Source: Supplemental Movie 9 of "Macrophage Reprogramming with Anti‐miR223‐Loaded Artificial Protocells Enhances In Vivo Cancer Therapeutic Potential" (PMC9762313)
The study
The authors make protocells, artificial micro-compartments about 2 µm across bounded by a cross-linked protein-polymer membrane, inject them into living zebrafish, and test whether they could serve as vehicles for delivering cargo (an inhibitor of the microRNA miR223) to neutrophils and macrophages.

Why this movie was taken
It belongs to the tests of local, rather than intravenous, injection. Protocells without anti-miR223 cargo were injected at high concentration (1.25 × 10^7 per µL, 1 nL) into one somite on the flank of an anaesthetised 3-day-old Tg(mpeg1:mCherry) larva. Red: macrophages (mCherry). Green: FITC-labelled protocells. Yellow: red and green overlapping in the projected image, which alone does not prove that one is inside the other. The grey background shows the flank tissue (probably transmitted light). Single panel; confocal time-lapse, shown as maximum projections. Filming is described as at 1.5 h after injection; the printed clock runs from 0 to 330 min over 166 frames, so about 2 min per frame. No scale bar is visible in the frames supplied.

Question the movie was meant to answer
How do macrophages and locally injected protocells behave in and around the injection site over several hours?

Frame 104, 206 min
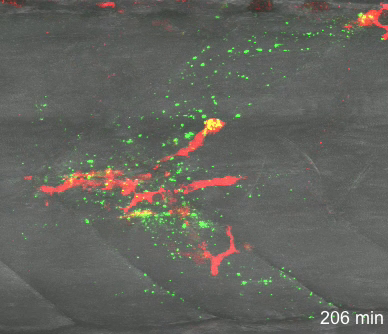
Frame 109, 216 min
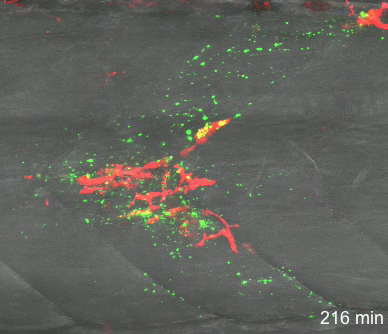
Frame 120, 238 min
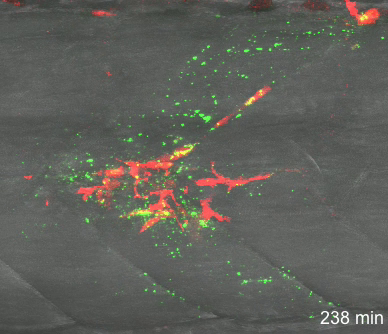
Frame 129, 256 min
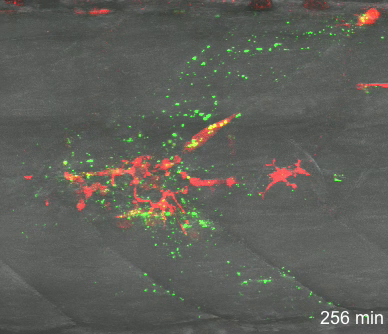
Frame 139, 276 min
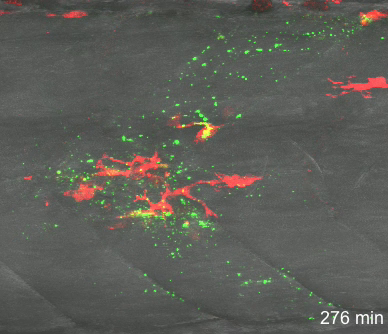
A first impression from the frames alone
Two small mCherry bodies stay behind after the apical macrophage withdraws and remain fixed for about two hours. Seen: the apical macrophage spreads outward by 188 to 200 min and retracts by about 206. Small FITC-free mCherry spots are then visible near its former outer end. Two of them appear at almost unchanged positions in sheets from about 226 to 330 min, while all nearby cells move. The notes do not mention them. Known: migrating cells can leave retraction fragments or migrasome-like vesicles. Inference: the macrophage pinched off adherent cytoplasm that no neighbour cleared for about two hours. Alternatives are the tip of a deeper, sessile macrophage or a very thin, persistent connection.

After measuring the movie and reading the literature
Red specks were there before the macrophage's retreat
Two tiny fixed red specks that looked like pieces left behind by a retreating macrophage are already there, faint, in the first frame of the movie, more than three hours before that retreat, so the retreat did not make them.

What could not be tested comes first: only a maximum projection of one larva is available, so the depth, identity and true contacts of the specks are unknown.

The first reader saw a macrophage spread along the midline at 188-200 min, withdraw by about 206 min, and seemingly leave two red, protocell-free bodies that stayed fixed to the end. That would be a macrophage shedding cytoplasm that its neighbours failed to clear.

The bodies are real, 2 of 2: compact, almost free of FITC, and fixed to about a pixel over frames 104-166. But 2 of 2 were present before the retreat. They are seen in frame 1 and through a fine series, in frames 1-5 before any connected contact, and above threshold in 166 of 166 frames. This meets the first reader's own refutation test. Spot A is also in the Figure 3A still that matches frame 1.

Two things make it look like shedding. Macrophage processes overlap A in projection just before the withdrawal, which then uncovers it. And both specks brighten, 2.5-fold for A and 6.7-fold for B, so B is hard to see in early stills. Neither shows a detectable step at the retraction, although the same fit recovers a synthetic 50% step; an addition of up to about 20% to B cannot be excluded.

Some measurements went against a simple story. B steps up by about a quarter at a contact near frame 67, though it was already there at frames 58-64. My earlier claim of zero drift was wrong: the tissue shifts about 2 px between roughly frames 40 and 80, and both specks follow it. That shows they are held in the tissue. Lateral shift makes focus movement plausible as a cause of brightening, but brightening continues after the shift ends, and green and grey signals fall. The cause is therefore untested.

Three identities stay open: the tip of a sessile mpeg1-positive cell, debris deposited before filming, or an autofluorescent granule. Movie S5 has similar static specks, but their persistence there is shown only for about five minutes.

The paper's passages, Figures 3 and 5 and the supplement legends read do not mention them. The nearest opened paper reports stationary microglial debris that arriving microglia quickly remove. What remains is non-clearance of two unidentified specks after projected contacts, which establishes nothing new. True objects, wrong story: low score.

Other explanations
1) Fragments or migrasomes pinched off at about 200 min (first reader). Against: 2 of 2 are there from frame 1 and neither shows a detectable step. About 2-3%.
2) Fragments shed before filming, possibly with material added later. For: red, FITC-poor, on the macrophage route; B steps up at the frame-67 contact. Against: no separation seen; A shows no upward step at either tested contact window or at the retraction. About 30%.
3) Tip of a deeper or sessile mpeg1-positive cell. For: fixed, brightening, faint halo around B late. Against: no process seen joining it outside transient contacts. About 35%.
4) Autofluorescent pigment or granule. For: fixed in tissue; specks in Movie S5. Against: strong brightening while pigment patches do not brighten alike. About 28%.
5) Compression or registration artefact. Against: both follow the tissue's 2 px shift. About 2%.
The remainder is unassigned.

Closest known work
PMC11524473 (opened, passages) is nearest: stationary GFP-positive microglial debris in zebrafish brain, removed when intact microglia come near. Same: small fixed reporter-positive puncta apart from moving phagocytes. Differs: brain, dying microglia, fast clearance; here trunk, origin unknown, not cleared after projected contacts.
PMC9285731 (opened, passages): mpeg1:mCherry macrophages crawl along the trunk lateral line; the passages read describe no fixed specks.
PMC11473597, PMC9023195 (abstracts in search only): migrasomes form on retraction fibres; these specks predate the retraction.
PMC7237208 (abstract in search only): mpeg1-positive non-haematopoietic skin cells, a lead for rival 3.
Left as new: nothing established; only non-clearance of 2 specks of unknown nature.

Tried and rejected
Looked for a separation moment at frames 92-104: a process reaches A, then leaves it where it already was. Tested new deposition at B at frame 67: the speck is there at frames 58-64, is touched by a process at about 66-68, and remains; the later column change matches whole-tissue shift, but a modest brightness step survives. Tested uniform red gain with pigment patches: unlikely. No duplicated frames. My first drift estimates (10-20 px column jumps) came from a strip containing the clock and were discarded; re-measured in four regions as about 2 px (one further green region gives the same within one source pixel).

